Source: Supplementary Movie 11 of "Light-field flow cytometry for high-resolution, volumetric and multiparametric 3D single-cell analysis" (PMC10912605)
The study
The authors build an imaging flow cytometer that records cells moving through a microfluidic channel and computes a 3D volume from a single camera frame. They test it on beads and several cell types, including Jurkat cells (a human T lymphocyte line) given staurosporine, a protein kinase inhibitor widely used to induce apoptosis.

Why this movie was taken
It is one of a series with different treatment times; here the cells had 1 µM staurosporine for 60 min, then were stained, fixed and put through the flow. Magenta is mitochondria (MitoTracker Deep Red, 680 nm); cyan is the nucleus (SYTO16, 516 nm). There is one panel, a tilted 3D view: the white wire box outlines the reconstructed volume, with X, Y and Z axes at lower left. The two colours may appear in separate frames. The icons at top right belong to the viewing software. The printed clock runs from 0.000 to 0.140 s; the camera ran at 200 frames per second. Scale bar 32.5 µm (500 voxels).

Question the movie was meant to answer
What are the shape and 3D arrangement of the nucleus and mitochondria in flowing cells after 60 min of staurosporine?

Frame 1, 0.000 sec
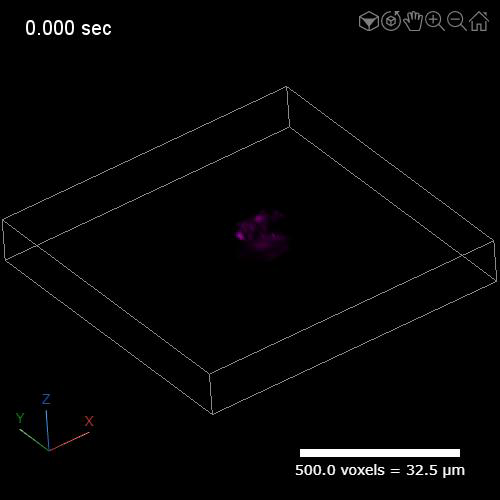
A Jurkat T cell is mostly nucleus, with its mitochondria confined to the thin surrounding cytoplasm, where they normally make ATP and keep cytochrome c behind their outer membrane. In other work, staurosporine, by blocking many kinases, shifts the BCL-2 family balance toward BAX and BAK. These permeabilise the outer membrane, and the released cytochrome c activates caspases that later condense and break up the nucleus. Mitochondria often fragment and cluster along the way, so the experiment asks how far both organelles have been remodelled after 60 min. Because the cells are fixed, each is a snapshot of that time point; over 0.14 s, flow can carry or turn a cell, but apoptosis cannot advance.

Here one cell's mitochondria occupy a region about 10–11 µm across, roughly the size of a whole Jurkat cell, so they have not collapsed into a single compact mass. They form an uneven, clumpy layer with two brighter foci at one edge, above a dimmer, hazier layer, and a dark notch opens between the two on the opposite side. The notch may mark the nucleus, or only a gap between an upper layer and its axial blur. MitoTracker loading depends largely on membrane potential, so the mitochondria probably retained some polarisation when stained. The clumps could be early fragmentation, but flowing cells in the paper's untreated movie have equally clumpy mitochondria, so this cell is not visibly different from a healthy one.

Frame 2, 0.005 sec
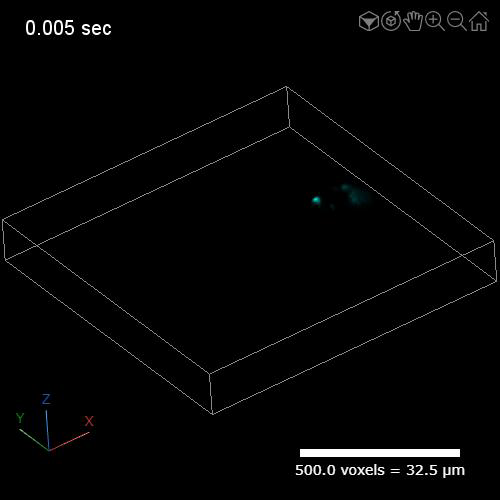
Nuclear DNA, now reported by SYTO16, is not seen as a single rounded body. One compact, bright focus under 2 µm across lies roughly 8 µm from a dimmer, diffuse patch with a small knob, with only faint specks between. This could be chromatin condensation and nuclear break-up. In other work, caspase-3 releases the nuclease CAD to cut DNA, while lamin cleavage and ROCK1-driven contraction help tear the nucleus apart. If so, this damage predates fixation; it did not arise in 5 ms. However, the paper's untreated movie also contains cells with full-sized, clumpy mitochondria whose SYTO16 shows only a bright focus and specks, so this pattern can arise without the drug, perhaps because the rest of a nucleus is too dim or poorly reconstructed to display.

Each frame carries one stain, so the missing mitochondrial signal does not show depolarisation. The nuclear signal lies about 17–20 µm farther along X than the mitochondria did and at nearly the same Y, so it is probably the same cell carried by flow. If so, its broad mitochondrial layer also argues against a late apoptotic body, though a second cell or stained debris remains possible.

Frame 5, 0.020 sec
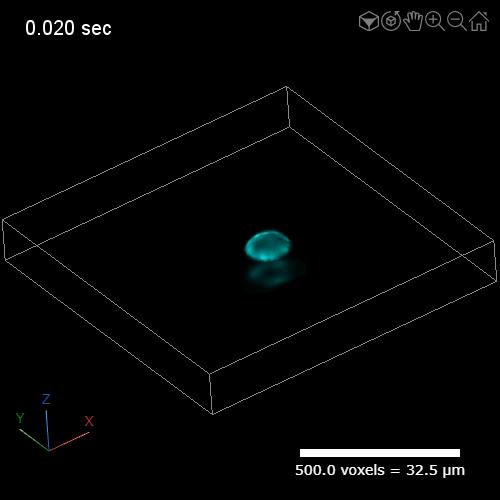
The cells are at different stages after the same 60 min: unlike the scattered DNA at 0.005 s, the nucleus now in view is a single smooth oval about 9 µm across. The nucleus at 0.010 s was also largely whole, but carried a bright focus at one edge. Because the cells are fixed, these are different cells, not a nucleus reassembling. In other work, apoptosis starts asynchronously because cells differ in BCL-2-family protein levels, so some delay BAX/BAK activation.

SYTO16 is stronger along the current nucleus's rim. Chromatin may be condensing against the lamina, an early apoptotic stage, but normal peripheral heterochromatin would look similar. The dim patch beneath could be a second nucleus or a reconstruction ghost.

At 0.015 s, mitochondria formed an incomplete shell about 11 µm across around a dark, nucleus-sized cavity. The current nucleus lies about 17 µm farther along X, matching the first pair's step, so it may be the same cell carried by flow. If so, this supports the notch as the nucleus's place.

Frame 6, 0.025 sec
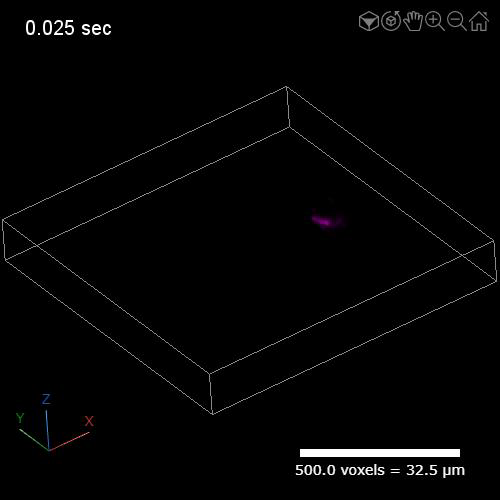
The mitochondria in view make only a small, dim, bent strip, about 6–7 µm long and 1–2 µm thick, with one brighter focus, unlike the broader shells seen at 0.000 and 0.015 s. Yet the strip lies about 15 µm beyond the 0.020 s nucleus along X, and shell, nucleus and strip hold the same Y position within about 1 µm. The simplest reading is one cell carried past, with the two stains shown alternately.

In a fixed cell a shell cannot collapse within 10 ms, so if this is one cell, rotation, focal depth or incomplete reconstruction must hide part of the shell. Flowing cells in the paper's untreated movie vary as much: their lit mitochondrial area can change two- to threefold between frames along one lane. The strip's small size is therefore weak evidence of damage.

A second cell or detached apoptotic body is not excluded. In that case, mitochondria may have clustered on one side of a nucleus, as reported in other apoptotic cells, or most may have lost membrane potential before staining and taken up little MitoTracker, as can follow outer-membrane permeabilisation.

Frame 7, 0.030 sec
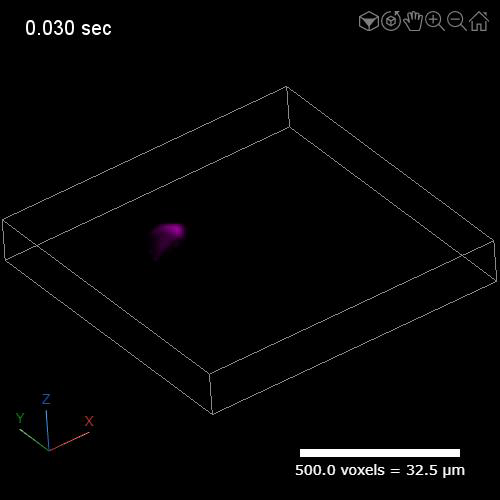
A different cell or fragment is now in view, and its mitochondria are packed mainly to one side. They form a dense cap about 5–6 µm across, with a dimmer, tapering tail, and show no shell or nucleus-sized cavity. The signal lies well back along X from the strip at 0.025 s and is also offset in Y by about 16 µm, so the strip did not thicken into this cap; one cell has left and another has come into view.

The one-sided packing fits mitochondrial clustering reported in other dying cells. In stressed tumour cells, fragmented mitochondria are carried along microtubules to one side of the nucleus, and nocodazole prevents it (PMC8835529), so such a cap would be made by active transport rather than by collapse. However, healthy T cells also gather mitochondria near the centrosome, and similar caps appear in the paper's untreated movie, so a cap alone does not show death. The brighter cap could reflect more mitochondria or better-polarised ones at staining. The tail runs roughly along Z, so it may be axial reconstruction blur rather than mitochondria. Without SYTO16 signal here, the nucleus's state and position remain unknown.

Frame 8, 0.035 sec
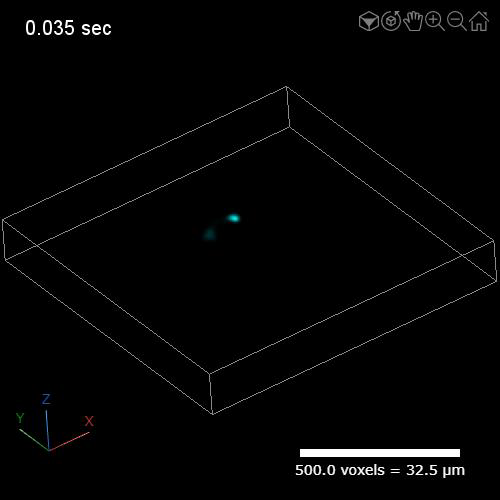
The DNA in view appears as two small bodies, not one nucleus. SYTO16 marks a compact bright focus about 2–3 µm across and, about 6 µm away, a much dimmer patch about 2.5 µm across, with only a faint trace between. A whole nucleus, such as the 9 µm oval at 0.020 s, should fill this space. This resembles the 0.005 s object and could be chromatin condensation and nuclear break-up completed before fixation.

Timing makes that uncertain. In a staurosporine-treated B-cell lymphoma line, caspase-3 activity rose only after 2 h or more and DNA fragmentation after 3 h or more (PMC3901126), and the paper's untreated movie also shows such foci with faint specks. A faint nucleus hidden beside a bright focus, debris or a reconstruction ghost could make the same pair. The dim patch may be looser or partly degraded chromatin.

The DNA lies about 12 µm ahead of the mitochondrial cap, mainly along X. If flow carried the same cell there, clustered mitochondria and split DNA would belong together, but that pairing remains unproven.

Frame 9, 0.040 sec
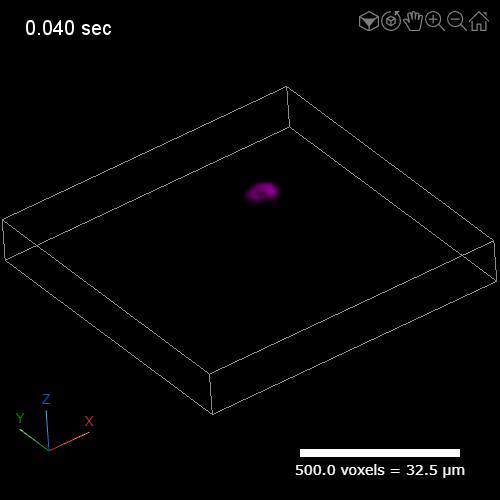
The mitochondria in view form a small, lopsided ring, about 7 µm by 4 µm in this tilted view. They are densest on the leading X side, and the dim centre is only about 1–2 µm across. That gap is much too small for an intact nucleus like the 9 µm oval at 0.020 s, unlike the cavity at 0.015 s. This could be mitochondria crowding around a shrunken nucleus or nuclear fragment, or into a shrunken cell. Early shrinkage would suit the time point: in a staurosporine-treated B-cell lymphoma line, cells lost volume within 1 h, before caspase-3 activation (PMC3901126), through loss of K⁺, Cl⁻ and water. Reconstruction blur could also partly fill a larger cavity, and a mitochondrial ring with an undersized hole also appears in the paper's untreated movie.

The ring lies about 11 µm beyond the split DNA, mainly along X, close to the preceding step from the cap, and returns to the cap's Y position. One cell carried by flow therefore becomes more plausible. If so, rotation could turn a cap into an apparent ring. The continuing MitoTracker signal suggests some membrane potential at staining; it does not exclude cytochrome c release.

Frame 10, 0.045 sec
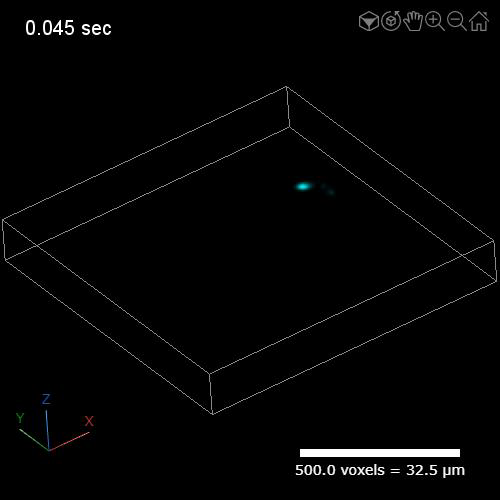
The DNA again shows no sign of a whole nucleus. SYTO16 marks one compact body, about 3 µm by 1.5–2 µm, and two very faint specks, the farther about 6 µm away. That spacing matches the split DNA at 0.035 s, so this is probably the same DNA, carried on by flow.

The dense body lies about 8–9 µm beyond the mitochondrial ring, mainly along X. Both DNA sightings sit about 4 µm to the same side of the two mitochondrial sightings across Y, so the offset is repeatable. Together, cap, split DNA, ring and this pair look like one passing cell, with its mitochondria massed on one side of its compact DNA. Clustered mitochondria beside split DNA would suit apoptosis, but a lane in the paper's untreated movie alternates mitochondrial caps and compact DNA in the same way, so the combination is not specific to the drug.

The specks are fainter than the 0.035 s patch, but a fixed cell cannot lose chromatin in 10 ms, so rotation, focus or display scaling is likelier. With the channels in separate frames, the overlap of DNA and mitochondria cannot be checked.

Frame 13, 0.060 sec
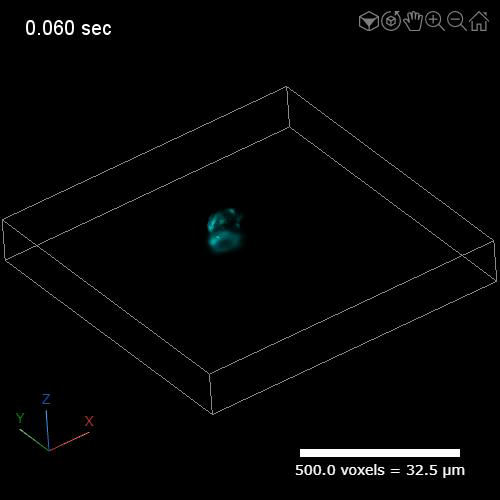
The latest nucleus keeps much more of its overall size than the split DNA at 0.045 s, but its chromatin is unevenly packed. SYTO16 fills a body about 7 by 9 µm in this tilted view: a clumpy upper part with bright edges around a dark interior, above a smoother, rimmed oval. At 0.055 s, the DNA was a smaller, lumpy body, about 5 by 4 µm, with a faint extension below. The larger body lies about 18 µm farther along X and only about 2 µm away in Y, so flow may have carried one cell through both frames. A fixed nucleus cannot swell in 5 ms, so the earlier view would then have shown only part of it, as rotation, focus or its place near the edge of view could do.

In other apoptotic cells, chromatin condenses against the nuclear envelope before it breaks up, which would give this rim and hollow. The two tiers could be nuclear lobes, but similar dim material lay below the nuclei at 0.020 and 0.055 s, and many nuclei in the paper's untreated movie show the same two tiers, so they are more likely upper and lower surfaces, or an axial ghost, of one nucleus.

At 0.050 s, only a faint mitochondrial strip about 3–4 µm long was visible, well back along X and about 10–12 µm away in Y from both nuclei, so it belongs to neither.

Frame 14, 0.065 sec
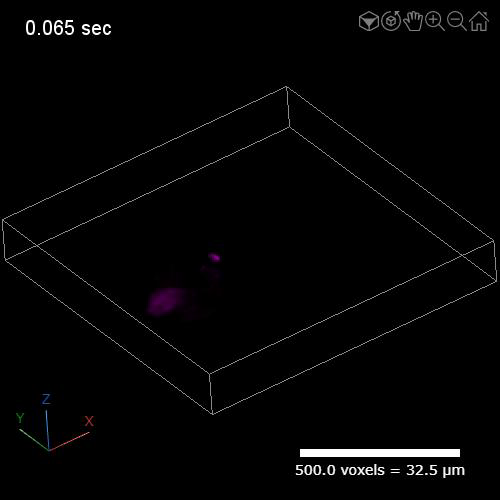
The mitochondria now in view fall into two unequal groups, with no shell around a nucleus-sized space. MitoTracker marks a compact focus, about 2 µm long, and a dim, diffuse patch about 7 by 5 µm, lying roughly 13 µm apart in this tilted view, mainly along X, with only faint traces between. That gap exceeds the width of the shells seen earlier, so these are probably two objects, perhaps a cell and a detached apoptotic body or debris, although the faint traces could link them within one long cell or a doublet.

The patch could be a cell whose mitochondria had largely lost potential before staining, as often follows outer-membrane permeabilisation, while the focus kept a few better-polarised ones. However, the patch is blurred as well as dim, so defocus or reconstruction error would look the same, and its dimness is weak evidence for depolarisation.

Both lie behind the 0.060 s nucleus along X, against the suggested flow direction, so neither can safely be assigned to it.

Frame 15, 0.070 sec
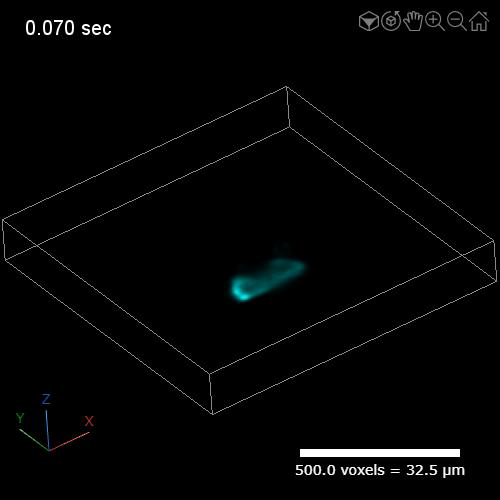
The DNA now in view is one continuous but strikingly elongated body, not a scatter of fragments. SYTO16 extends about 15 µm, mainly along X, and is about 5 µm wide, much longer than the 9 µm oval at 0.020 s. Its trailing end carries a bright crescent around a darker interior, while the rest is dimmer with a faint rim. The crescent fits chromatin condensing against the nuclear envelope on one side, reported early in apoptosis before break-up, and would predate fixation.

The length is harder to explain. Two touching nuclei, one more condensed, or a misshapen nucleus are possible, but alignment with the suggested flow axis also makes motion smear plausible.

The body lies roughly 15 µm ahead of the 0.065 s mitochondrial pair's midpoint. If they belong together, that 13 µm gap could fit within one long cell or a doublet, so my argument for unrelated objects or debris is weaker. The pairing remains unproven.

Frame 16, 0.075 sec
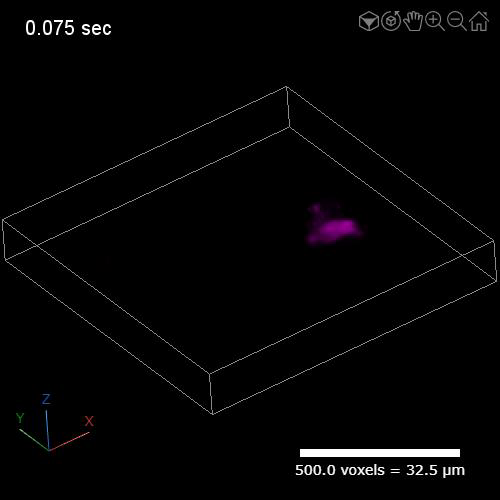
The mitochondria in view form one continuous, lopsided mass, with no shell around a nucleus-sized space. MitoTracker fills a body about 11 by 5 µm in this tilted view, with a brighter core about 6 µm long and a faint tuft to one side. This fits perinuclear or one-sided clustering, as reported in other apoptotic cells, but a normal centrosomal cluster seen edge-on could look similar. The even signal may be tightly packed mitochondria blurred together, so it does not show fusion. Its brightness suggests some membrane potential at staining.

The mass lies about 17 µm ahead of the 0.070 s nucleus, mainly along X, close to the preceding 15 µm step, so flow could have carried one cell through all three frames. However, fixed mitochondria cannot merge from two groups 13 µm apart within 10 ms, and this mass is shorter than the 15 µm DNA body. Either different objects are involved or reconstruction, smear or rotation distorted some views.

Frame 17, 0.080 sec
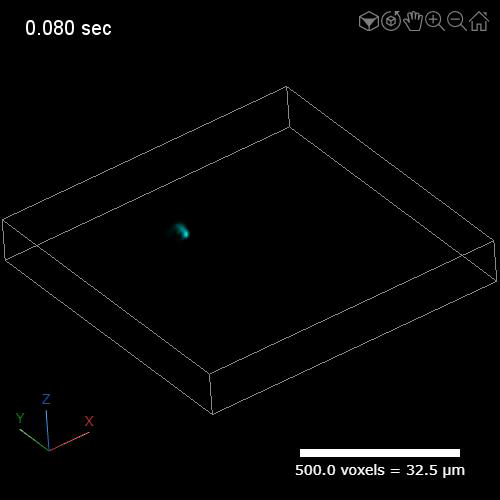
A different cell or fragment has entered view, and its DNA is concentrated in a small, curved cap rather than filling a whole nucleus. SYTO16 marks a crescent about 3.5–4 µm long and 1–1.5 µm thick, brightest at one end, around a darker hollow, with faint signal trailing behind. It lies well back along X from the 0.075 s mitochondria and is also offset in Y, so it is probably not that cell's nucleus.

The curve could be chromatin compacted against a nuclear envelope. In other apoptotic cells, such rims or crescents form first, and later compaction and break-up need nucleases such as CAD. Here the arc would belong to a body far smaller than the 9 µm oval at 0.020 s, so it may be a strongly shrunken nucleus or a separated fragment. Alternatively, it could be the brightest edge of a larger nucleus, with the rest too faint to display. That is a serious alternative, because several nuclei in the paper's untreated movie show a bright SYTO16 crescent on one side of a dim, rounded body. No MitoTracker signal is shown in this frame, so its mitochondrial state is unknown.

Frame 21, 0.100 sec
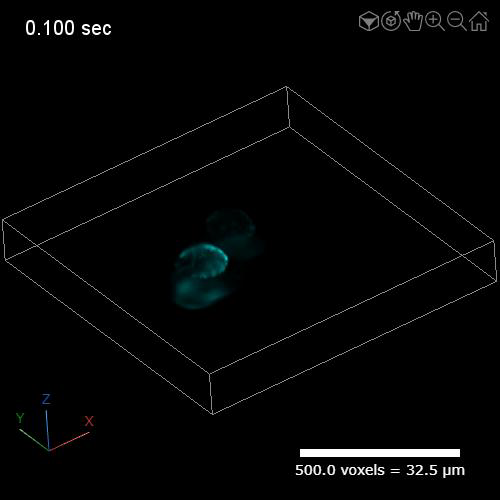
Two cells now in view still hold their DNA in large, continuous nuclei, so 60 min of staurosporine has not broken up every nucleus. SYTO16 marks one bright nucleus about 10 by 7 µm and a fainter one of similar size. The bright one's beaded rim fits chromatin condensing against the envelope, but normal peripheral heterochromatin remains possible. The fainter one may bind less SYTO16 or lie out of focus. Both have a hazy second tier below, which makes ghosting likelier than nuclear lobes.

Just before, at 0.095 s, MitoTracker marked a faint arc and a compact focus about 12 µm behind these nuclei, in matching arrangement. If they are the same cells, one has mitochondria curved along its nucleus and the other has them clustered.

The earlier DNA cap was probably followed by its own mitochondria: a mass about 3 µm across at 0.085 s, then two foci at 0.090 s, advancing along X. That favours a shrunken cell or apoptotic body; rotation could explain the apparent split, since fixed mitochondria cannot divide.

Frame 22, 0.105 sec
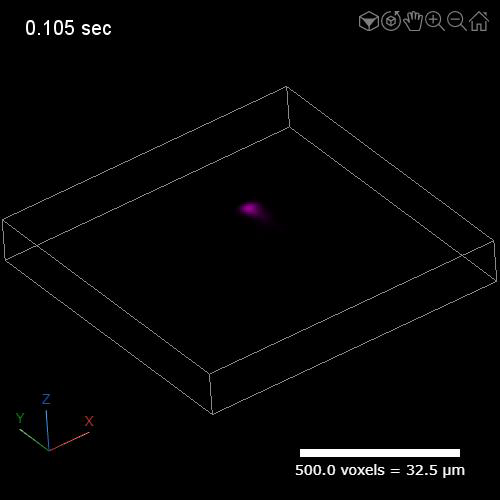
The only mitochondria visible form a small, one-sided cluster, a dense focus about 4 by 3 µm with a faint tail trailing off one side, and no shell around a nucleus the size of those at 0.100 s. This fits mitochondria gathered at one pole of a cell, with the tail perhaps a few more curving along the nucleus. As before, such clustering could be apoptotic or the normal gathering near a T cell's centrosome, and blur may exaggerate the tail.

The cluster lies only about 6 µm ahead of the fainter nucleus, but about 16 µm along X and well across Y from the brighter one. If both cells moved on by another 12 µm, the cluster would lie about 8 µm from the expected centre of either nucleus: behind the fainter one, or to one side of the brighter one. It could therefore belong to either cell. The other cell's mitochondria are missing, perhaps because they were too dim to display; fixed cells cannot lose them in 10 ms. My pairing of both nuclei with the 0.095 s mitochondria is therefore less secure.

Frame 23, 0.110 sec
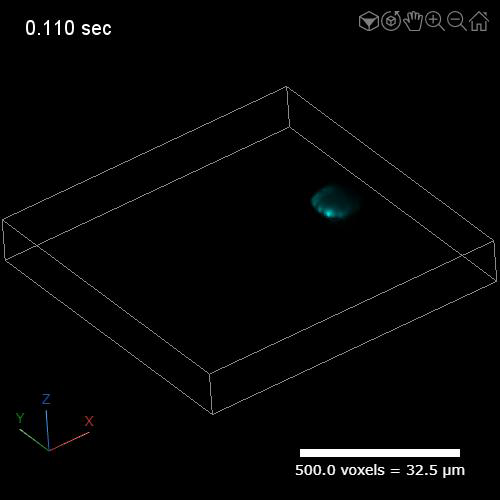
The DNA of this cell is still in one large nucleus, so it has not reached nuclear break-up, but its chromatin is unevenly packed. SYTO16 marks a body about 10 by 7 µm with a beaded rim along its trailing side, one bright focus just over 1 µm across, and a dimmer interior that fades toward the leading side. This fits chromatin beginning to condense in patches against the nuclear envelope. Normal peripheral heterochromatin could look similar, and the bead spacing may partly be reconstruction texture.

Its size, beaded rim and Y position match the brighter nucleus at 0.100 s, so flow probably carried that cell on, by about 14 µm per frame in this tilted view. The hazy lower tier is now missing. If it is the same cell, this supports ghosting, because a fixed nucleus cannot lose a lobe.

Midway along this path, the nucleus would have been centred about 5–6 µm from the 0.105 s mitochondria, just at its own edge. The fainter nucleus, moving at the same speed, would have been about 9 µm away. The cluster therefore fits better as this cell's mitochondria, massed at one side of a large, whole nucleus, although depth in the tilted view leaves that unproven.

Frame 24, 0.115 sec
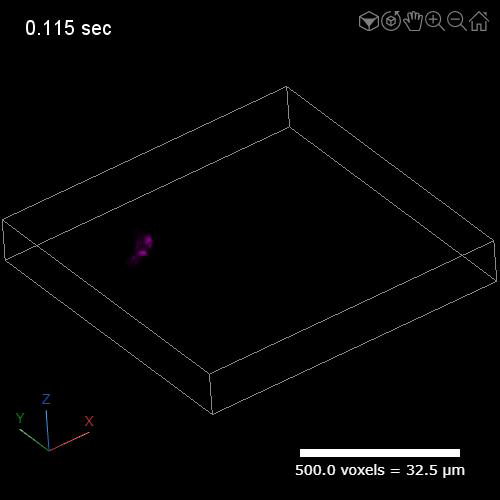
A new cell or fragment has entered view, and its mitochondria are gathered into a small, broken cluster rather than a shell around a nucleus. MitoTracker marks two foci about 2.5–3 µm apart, joined by dimmer signal, with a faint tail, about 7 µm long in all. It lies roughly 40 µm from the 0.110 s nucleus, mostly back along X, so it is not that cell's mitochondria.

The clumping fits mitochondria that fragmented and bunched on one side of the cell before fixation. In other apoptotic cells, BAX/BAK activation comes with DRP1-driven fission, which would produce such separate clumps. However, a healthy T cell's uneven mitochondria, mostly too dim to display, could look similar, and the paper's untreated movie shows separate bright mitochondrial clumps too. The foci are stacked nearly along Z, so one may be an axial ghost of the other.

The remaining MitoTracker signal suggests some membrane potential at staining. Without SYTO16 here, the cluster cannot yet be tied to an intact or broken nucleus.

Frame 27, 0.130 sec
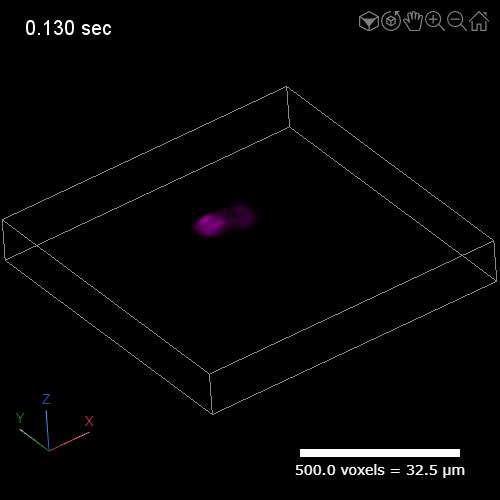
The mitochondria now in view form two joined groups along X, with no clear nucleus-sized cavity. MitoTracker marks a dense body about 7 by 5 µm and a dimmer, hazier lobe ahead, about 13–14 µm in all. At 0.125 s, mitochondria formed a flattened ring, about 7 by 3.5 µm, around a gap too narrow for an intact nucleus. Its 12 µm step to the dense body fits flow, but fixed mitochondria cannot multiply in 5 ms. Rotation, smear or defocus of one cell, or a neighbouring cell, probably explains the extra lobe. Its dimness therefore says little about membrane potential.

The earlier clumped mitochondria were probably followed by their own nucleus. At 0.120 s, about 12 µm farther along X, SYTO16 marked a broken rim about 8 by 5 µm, with one bright focus and a dark interior. If paired, mitochondrial clumping accompanied patchy chromatin condensation at the nuclear edge, which favours early apoptosis. However, separated fragments, or a whole nucleus with a dim interior, could look similar.

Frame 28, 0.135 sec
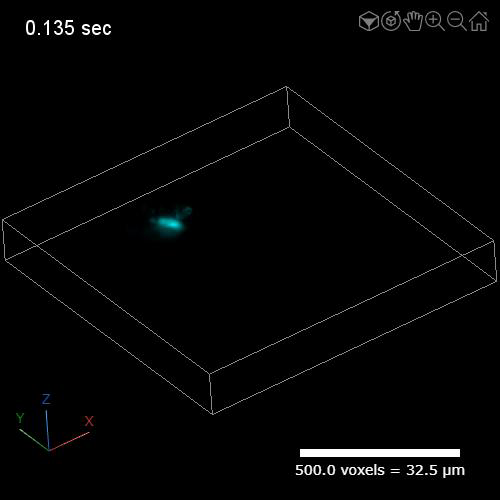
A different cell or fragment is now in view, and most of its DNA is packed into a dense bar, with no nucleus-sized oval like that at 0.020 s. SYTO16 marks a bright body about 5–6 by 2 µm, a dim, ring-like knob about 1.5–2 µm across some 4 µm away, and a faint speck at the other end. It lies behind the 0.130 s mitochondria along X and is shifted across Y, so it is probably not that cell's nucleus carried on by flow.

The dense bar and small satellites fit condensed chromatin with pieces budding or separating, a later apoptotic stage than the large, rimmed nuclei. In other work, caspase-cut lamins and actomyosin contraction allow such break-up. The bar runs across the suggested flow axis, so motion smear is unlikely to have made it. A flattened nucleus seen edge-on with dim chromatin hidden remains possible, and the knob could be debris. The haze beneath is probably axial blur. Without MitoTracker here, its mitochondrial state is unknown.

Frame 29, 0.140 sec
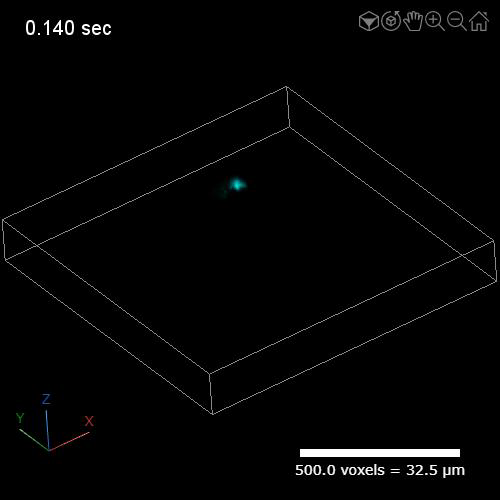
This DNA, too, is packed into one small, dense body rather than a whole nucleus. SYTO16 marks a compact, angular clump about 2.5–3 µm across, with a very faint patch about 3 µm behind it. It lies roughly 16 µm from the 0.135 s bar, nearly along X, which matches earlier flow steps, so it may be the same object. Fixed chromatin cannot compact within 5 ms, so the bar would have to have turned partly end-on, with its satellite knob swinging behind or dropping below display. DNA in one lane of the paper's untreated movie changes from a crescent to a compact focus in a similar way. A second apoptotic fragment or stained debris fits as well.

Across the series, DNA ranges from large, rimmed nuclei to small, dense pieces, and mitochondria from shells to clusters. That would fit asynchronous apoptosis at 60 min, but it does not show it: the brightest DNA body is under 5 µm long in 6 of these 14 nuclear frames and in 7 of 21 in the untreated movie, which also contains crescents, two-tiered nuclei and mitochondrial caps. With the stains in separate frames, the fraction dying and each cell's organelle arrangement remain uncertain.

